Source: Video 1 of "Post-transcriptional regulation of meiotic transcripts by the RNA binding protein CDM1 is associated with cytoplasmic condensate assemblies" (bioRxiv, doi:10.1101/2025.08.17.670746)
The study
The authors study CDM1, a tandem CCCH-type zinc-finger protein that earlier work linked to callose metabolism and male fertility. They examine mutants and fluorescent reporter lines in pollen mother cells, the cells in the anther that undergo meiosis to make pollen.

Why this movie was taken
It is part of the basic description of where CDM1 is in the cell and when it is present. Anthers of plants carrying CDM1-GFP (genomic CDM1 with its own promoter, fused to GFP at the C-terminus) are imaged alive by light sheet microscopy with a 20x objective. There is one greyscale panel; brightness shows signal in the GFP channel, and there is no separate DNA or membrane marker. The printed clock runs from 0.00 to 41.67 h over 126 frames, about 20 min per frame (the methods give 5-minute imaging intervals). Scale bar 20 µm. The paper does not identify the individual structures or tissue layers seen in the frames.

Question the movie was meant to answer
Where is the CDM1-GFP signal in pollen mother cells, and does its level or distribution change over the course of meiosis?

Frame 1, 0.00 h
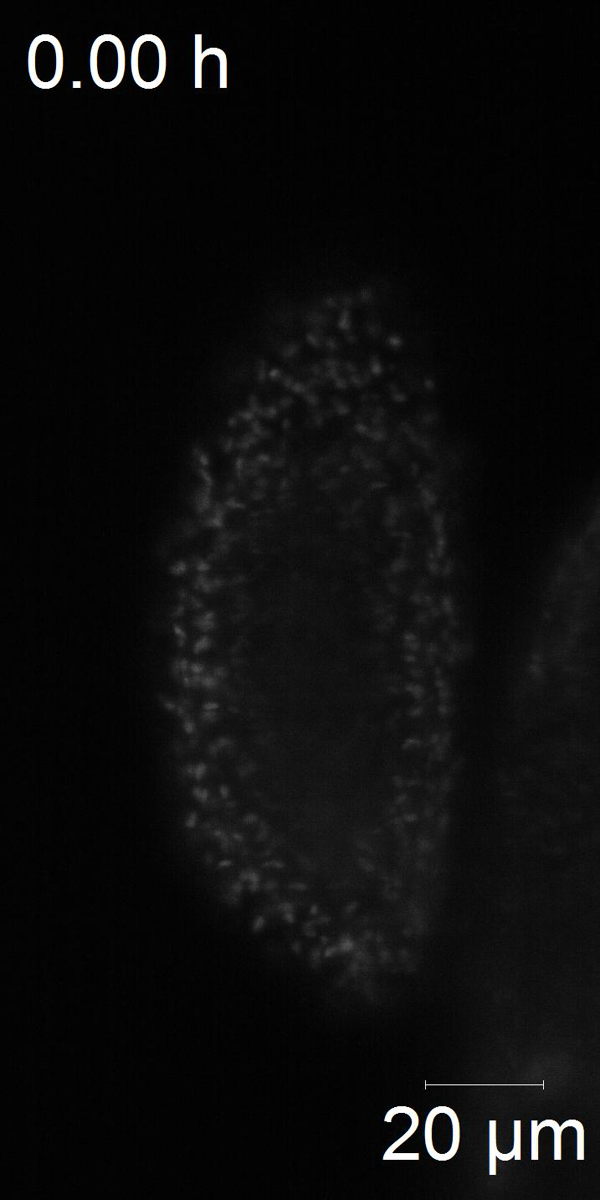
This is an anther lobe, built as concentric layers: epidermis, endothecium, middle layer and tapetum wrapped around a central column of pollen mother cells. Those central cells replicate their DNA, pass through a long meiotic prophase and two divisions, and form tetrads of haploid microspores. A callose wall encases them during meiosis and is later dissolved to free the microspores. CDM1 has been linked to callose metabolism, and tandem CCCH zinc fingers in other proteins often bind RNA, so it probably acts on gene expression rather than in the wall itself. Because the fusion runs on CDM1's own promoter, the movie can show when the protein accumulates, in which cells, and whether it is diffuse, nuclear or gathered into granules.

At the start, the core where the pollen mother cells should lie is barely brighter than the surroundings, with no resolvable cells or nuclei, so they contain little detectable CDM1-GFP. They may be before or early in meiosis, but nothing here stages them. The outer wall layers instead hold many separate bodies about 1–2 µm long. Their size, shape and position suggest plastids, probably chloroplast autofluorescence leaking into the GFP channel, though without a control CDM1-GFP there cannot be excluded.

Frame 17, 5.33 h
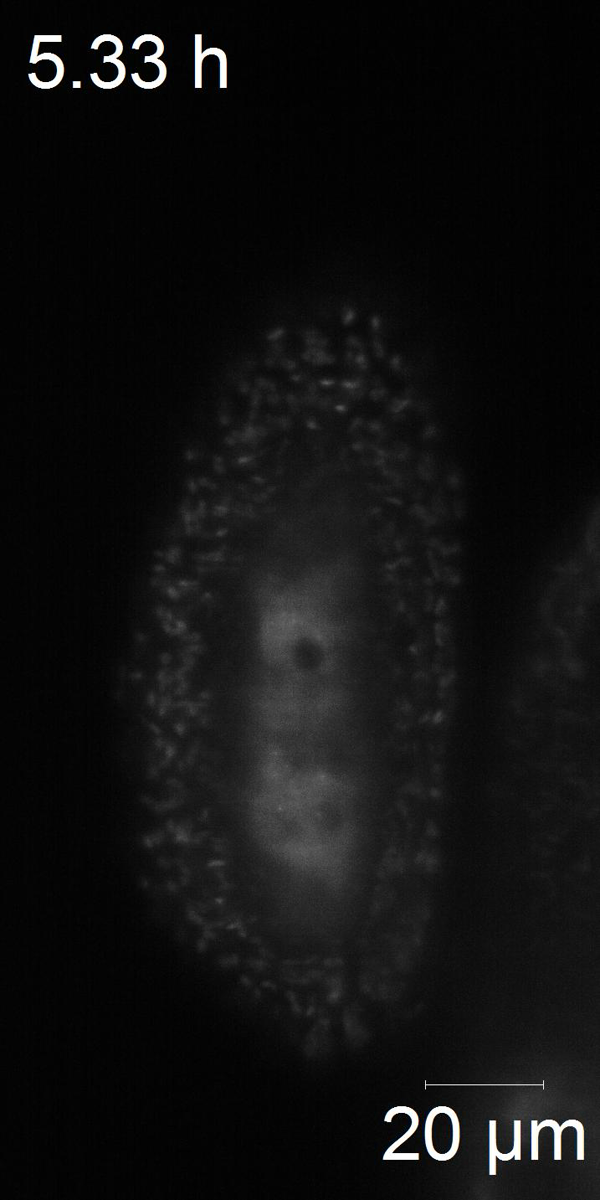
The pollen mother cells are accumulating CDM1-GFP. Their central column already rises slowly above the surrounding tissue from about 1.3 h, becomes recognisable by about 2 h and brightens at a growing rate to 5.33 h, while the plastid-like bodies in the wall do not brighten, so stronger illumination is not the cause. New transcription probably drives the rise, although relieved translation or slower protein turnover would look the same, and fluorophore maturation delays what we see.

The signal is mostly diffuse, as expected of a protein spread through cytoplasm. It leaves a sharp, round gap about 4.5 µm across in one cell and fainter gaps in another. These are probably nuclei excluding CDM1, but without a DNA marker a nucleolus or vacuole remains possible. A few faint specks are too weak to call granules.

A dark sleeve, probably tapetum, separates the column from the plastid-bearing layers, so CDM1 protein appears concentrated in the meiotic lineage. Transcripts of AtTTP, probably the same gene, were reported in both meiocytes and tapetum [PMC4378849], so a low tapetal level is not excluded. Uneven brightness along the column may reflect cell differences or depth. The meiotic stage remains unknown.

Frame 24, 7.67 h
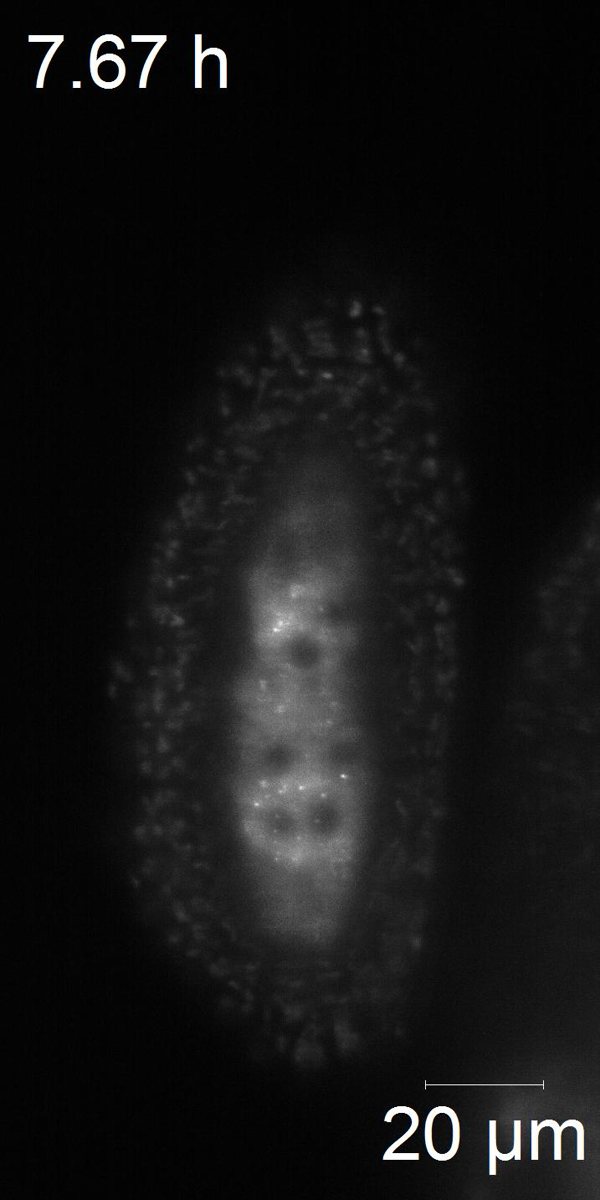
The pollen mother cells keep accumulating CDM1-GFP, and some of the protein now gathers into cytoplasmic granules. The diffuse signal rises first; small bright foci become clear by about 6.67 h, then grow brighter and more numerous to 7.67 h. The cytoplasm brightens alongside them, so new protein feeds both pools. The plastid-like bodies in the wall dim slightly, arguing against stronger illumination.

Similar round gaps, about 5 µm across, now show in several cells, strengthening the case that they are nuclei. Most foci lie outside them, several lining up between neighbouring gaps. In other work, plant tandem CCCH proteins enter P-bodies and stress granules, so CDM1 is probably joining RNA–protein condensates as its concentration rises or its RNA partners change. Stress from imaging, or an organelle, remains possible.

The paired gaps could be nuclei of adjacent cells or of one cell after meiosis I; no division is visible, so the stage stays open.

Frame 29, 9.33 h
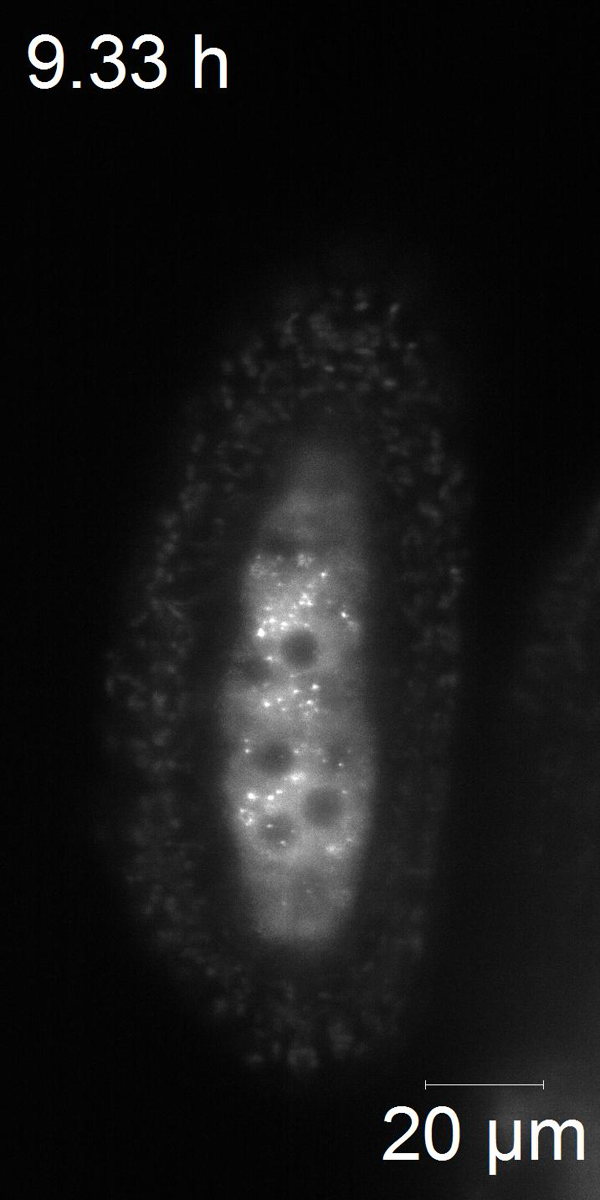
The pollen mother cells are moving more CDM1-GFP into cytoplasmic granules. Between 7.67 and 9.33 h the foci become brighter, larger and more numerous, most clearly from about 8.3 h. The diffuse cytoplasm also brightens, so granules grow without visibly draining the soluble pool. Condensates fed by continuing synthesis would behave this way; fusion could contribute, but individual granules cannot be followed at 20-minute steps.

Granules crowd particular patches of cytoplasm, often on one side of a round gap. This may reflect the lopsided cytoplasm known from meiotic prophase in Arabidopsis. The few foci over gaps could be nuclear, or cytoplasm above or below the nucleus.

The gaps stay round and sharpen against the brighter cytoplasm, as expected of intact nuclei. The lower pair persists throughout, longer than the brief interkinesis reported in other live imaging, so these are more likely neighbouring cells in prophase than products of meiosis I. The column's ends hold few granules, perhaps because of depth.

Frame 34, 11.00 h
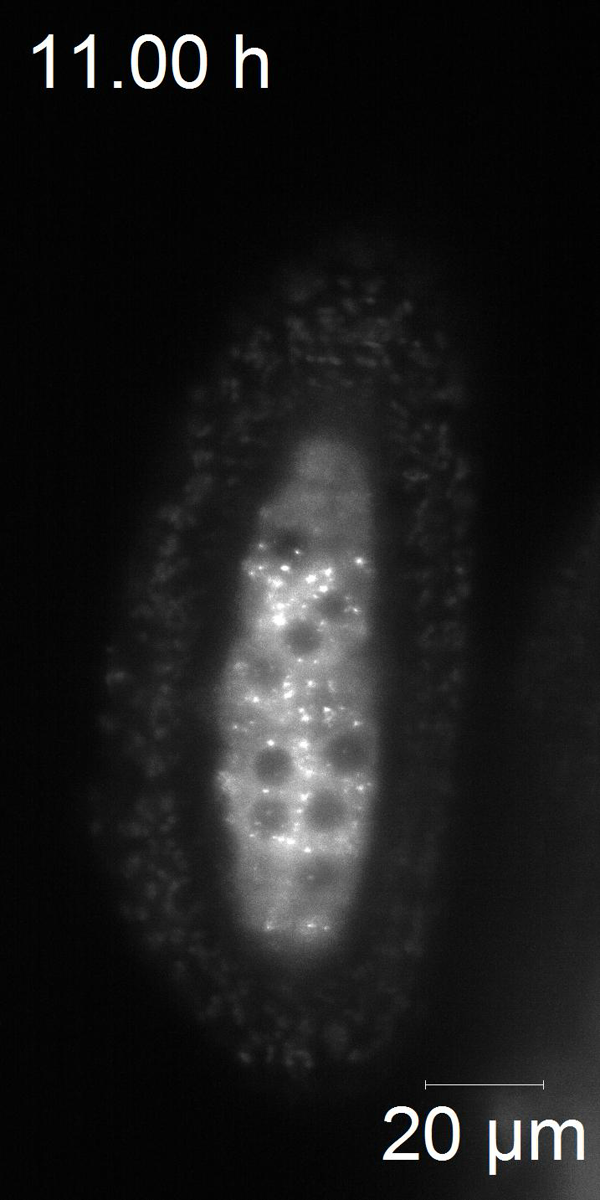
The pollen mother cells keep accumulating CDM1-GFP in both pools: the diffuse cytoplasm brightens through 11.00 h while granules stay abundant. The plastid-like bodies in the wall do not brighten, so continued net synthesis remains the likeliest source. Granules change position and grouping at almost every time point, so they are probably mobile, carried by cytoplasmic movement, although depth drift would also reshuffle them.

In the lower cells, granules clustered beside one nucleus at 9.33 h are spread more evenly around and between the nuclei by 11.00 h. This could mean that lopsided cytoplasm is becoming more symmetrical, as reported later in Arabidopsis prophase [PMC6559805], but cell borders are unseen. At the column's lower end, where a few granules had shown at 8.3–8.7 h and then become hard to see, they are clear again from 10.67 h. Cells there therefore made granules at about the same time as their neighbours, and changing depth explains the gap in between better than a lag does.

More round gaps are visible, but they emerge separately as cytoplasm brightens or focus shifts, without any visible division. The established gaps persist, consistent with intact prophase nuclei excluding CDM1.

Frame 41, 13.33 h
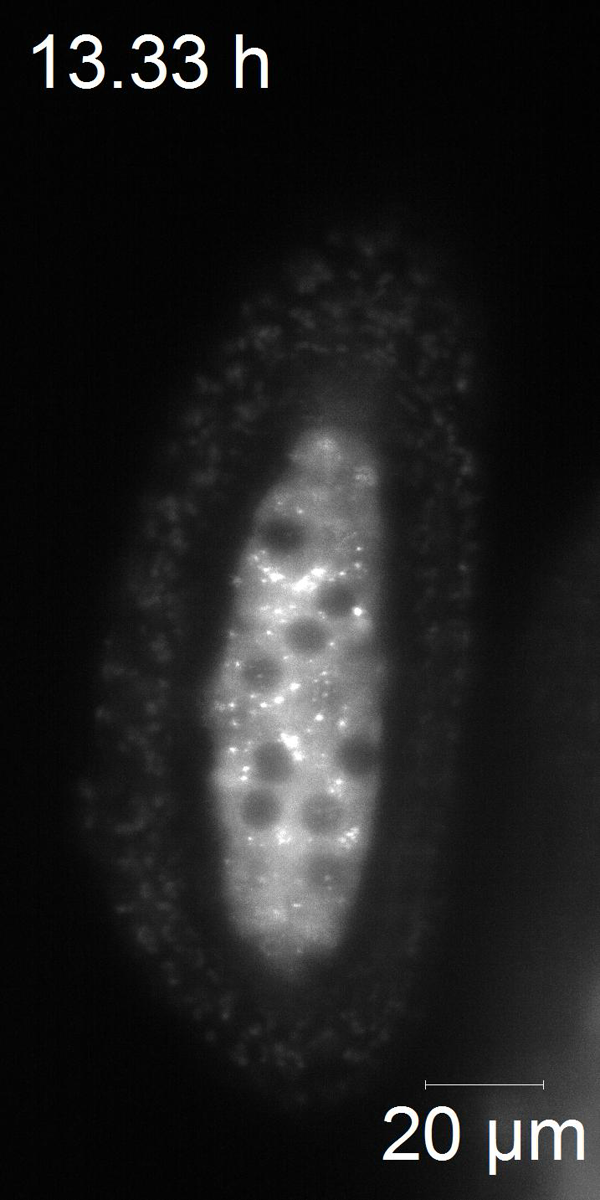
The pollen mother cells remain in what looks like the same stage, probably prophase, while CDM1-GFP gradually builds up in the diffuse cytoplasm and the granules change little overall. The clearest gain is at the column's upper end: its cytoplasm was smooth and dim at 11.00 h, and by 12.67–13.33 h it is brighter and holds a few small granules. Those cells may be accumulating CDM1 later than their neighbours, although a shift in focus could contribute.

Granules rearrange around nuclei that largely keep their places, so drift in depth alone is a weaker explanation and cytoplasmic movement a stronger one. Yet a dense granule patch persists between the uppermost nucleus and the next ones below. The more even spread noted in the lower cells is therefore not column-wide, and cannot serve as a staging mark.

The nuclei stay round and still exclude most CDM1. None visibly breaks down or divides, so granule formation clearly precedes any division in these cells.

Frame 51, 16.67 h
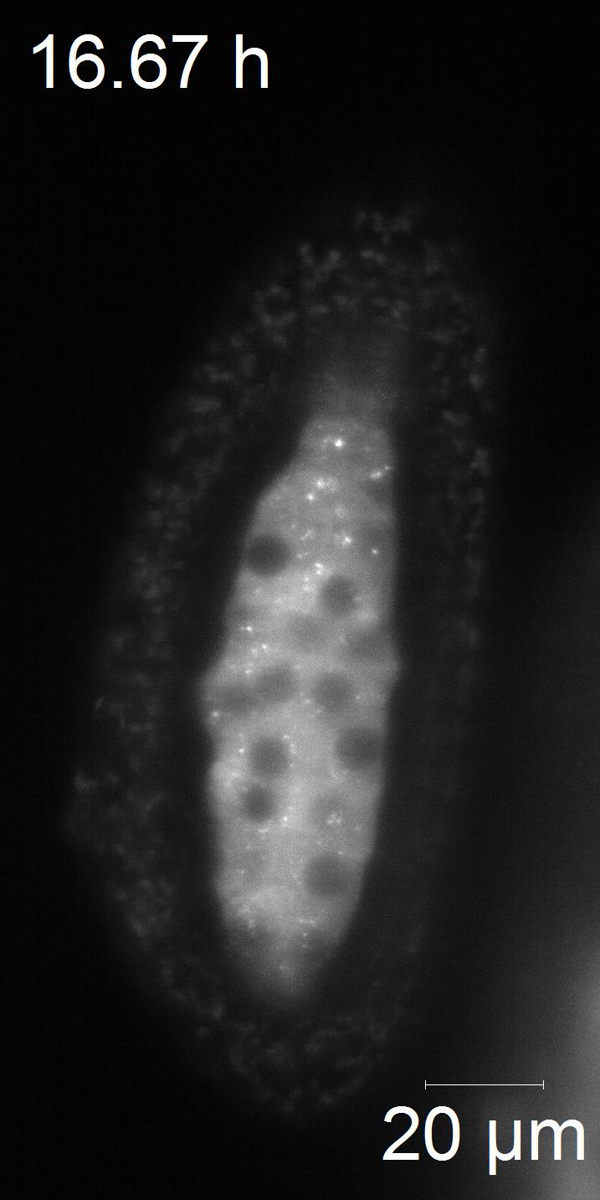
The pollen mother cells now lose much of their granular CDM1-GFP while the diffuse cytoplasmic pool stays high. From about 14.3 h the granules become fewer, smaller and dimmer, so that by 16.67 h about a third of the granule signal remains, whereas the cytoplasm has dimmed by only about 4%. The dense patch below the uppermost nucleus shrinks but stays conspicuous to about 16 h, leaving a small cluster and scattered specks by 16.67 h. Bleaching should also dim the cytoplasm, and general defocus should blur the nuclei. Some nuclei do fade as the plane shifts late, but granule loss starts earlier.

CDM1 is probably returning to the cytosol, either because the granules dissolve or because it leaves granules that persist; degradation balanced by synthesis would look similar. The second option deserves weight, because P-body and stress-granule markers in other Arabidopsis work form meiocyte granules that remain visible until tetrads [PMC13284301]. Since the loss comes with little fall in diffuse protein, rising concentration alone no longer explains assembly; changing RNA partners or protein modification fits better. Accumulating imaging stress also becomes less likely.

The upper-end cells keep discrete granules, so they may lose them later. Nuclei remain round and undivided, so granule loss also begins before any visible division, probably still in prophase.

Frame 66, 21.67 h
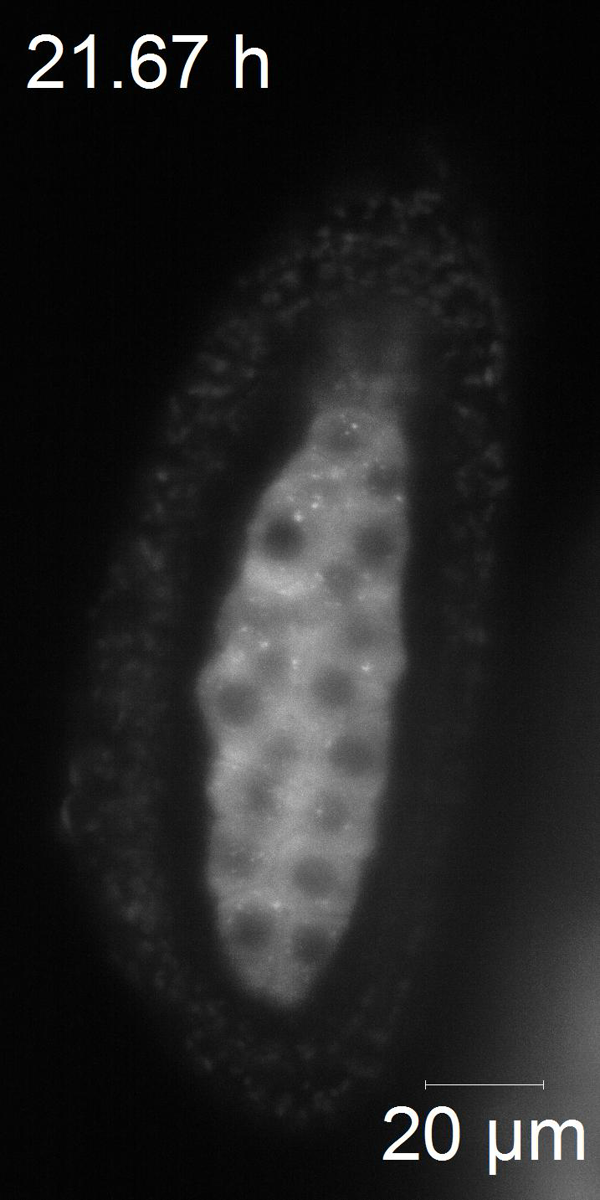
The pollen mother cells continue to shift CDM1-GFP out of granules and are now largely diffuse. The granule patch below the uppermost large nucleus breaks up last, still clustered at 19.33 h and nearly gone by 21.67 h. Upper-end cells also lose their bright granules, so they follow the same course later, supporting the suggested lag.

The cytoplasm beside the fading patch becomes a brighter diffuse band from about 19.3 h. Local release of granule protein would produce this, but uneven cytoplasm or a change of depth could too. Elsewhere the diffuse pool stays strong or dims slightly. Because the wall plastids also look fainter, this cannot yet be read as CDM1 degradation.

More nuclei appear at both column ends, probably through focus, and a blurred elongated gap at the left bulge resolves into separate round gaps, more likely overlapping nuclei than a division. Nuclei still exclude CDM1 and none visibly breaks down, consistent with prolonged prophase.

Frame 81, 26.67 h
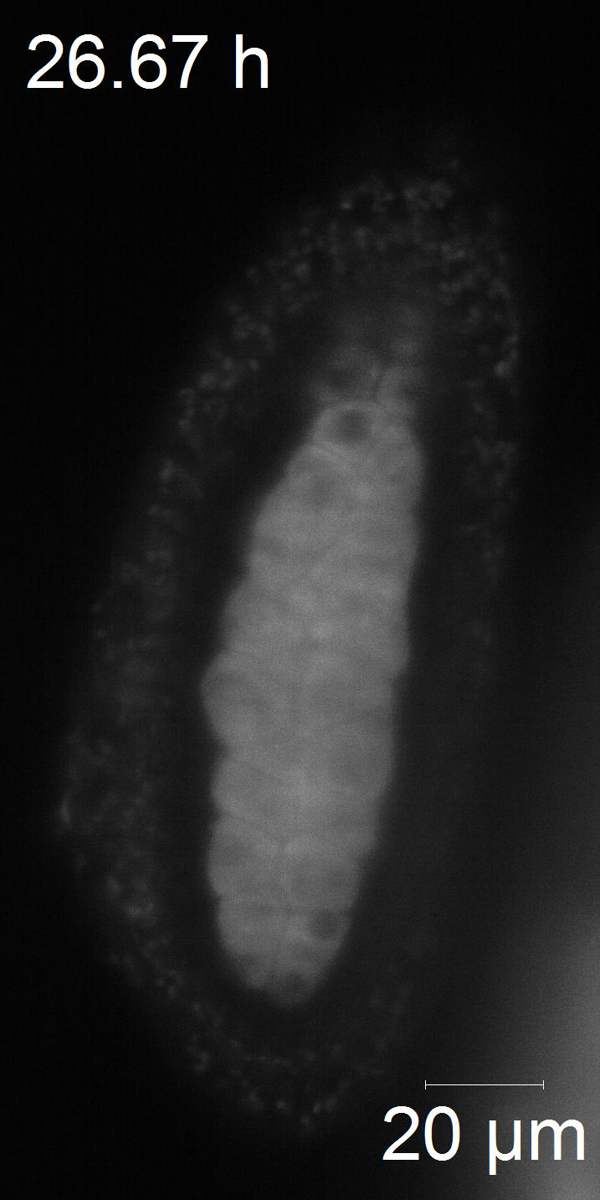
The pollen mother cells now leave prophase: their nuclear envelopes probably break down, letting CDM1-GFP mix into the former nuclear space. Nuclei are intact along the column at 25.00 h; the two lowest cells lose theirs by 25.33 h, the lower half by 26.00 h, and by 26.67 h nearly all are gone except at the upper end. The column outline and wall plastids stay distinct, so defocus is unlikely, and the abrupt loss fits breakdown better than gradual nuclear import. This strongly supports the gaps being nuclei and the preceding hours being prophase. Counting back with published durations [PMC6559805] would place granule growth near zygotene and fading in pachytene, if timing here was normal.

Breakdown takes over an hour to travel up the column, far longer than the roughly 4-minute gradient reported across another locule [PMC7012603]. The upper cells also kept granules longest, but the order of brightening does not match: the lowest cells came into view late yet break down first, so their lateness was probably depth. Granules dwindle to a few specks, mostly in upper cells, and almost none remain after breakdown. The bright cytoplasmic band also evens out. Column brightness falls, perhaps through dilution or protein loss, though bleaching may contribute.

Small gaps at the lower end from 26.33 h, about 1 h after breakdown there, could be nuclei re-forming after meiosis I; chromosome segregation cannot be seen.

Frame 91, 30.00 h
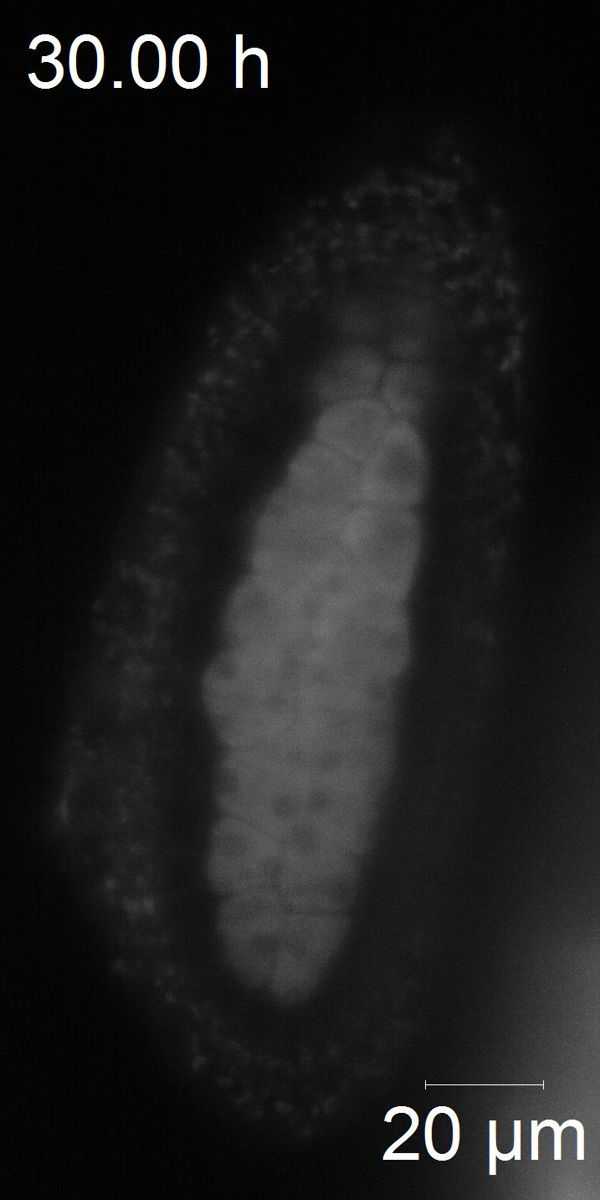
The pollen mother cells now appear to run through both meiotic divisions as a wave up the column. The last prophase nucleus at the upper end is gone by 27.0 h, while small gaps excluding CDM1-GFP open in the lower and middle cells, then enlarge. By 28.34 h gaps have reached the upper end but are fading from the lower cells; the lowest lose theirs by 28.67 h and the lower cells stay nearly uniform until smaller gaps appear at 29.34–30.00 h, some in close groups. This probably records nuclei re-forming for a short interkinesis, breakdown for meiosis II, then haploid nuclei forming. The upward order argues against focus alone, and supports the small gaps at 26.33–26.67 h being re-forming nuclei.

Brighter patches follow the same wave, peaking around interkinesis before evening out. CDM1 may regather briefly between sister nuclei, perhaps with the organelle band known there, but these patches are less discrete than prophase granules. The column is dimmer by 30.00 h, through protein loss or bleaching, and its lower cells, the first to divide, dim faster than its middle. That would suit a stage-linked loss, although they were already slowly falling behind in prophase. Dark seams between cells persist without clear new partitions, so cytokinesis is not yet evident.

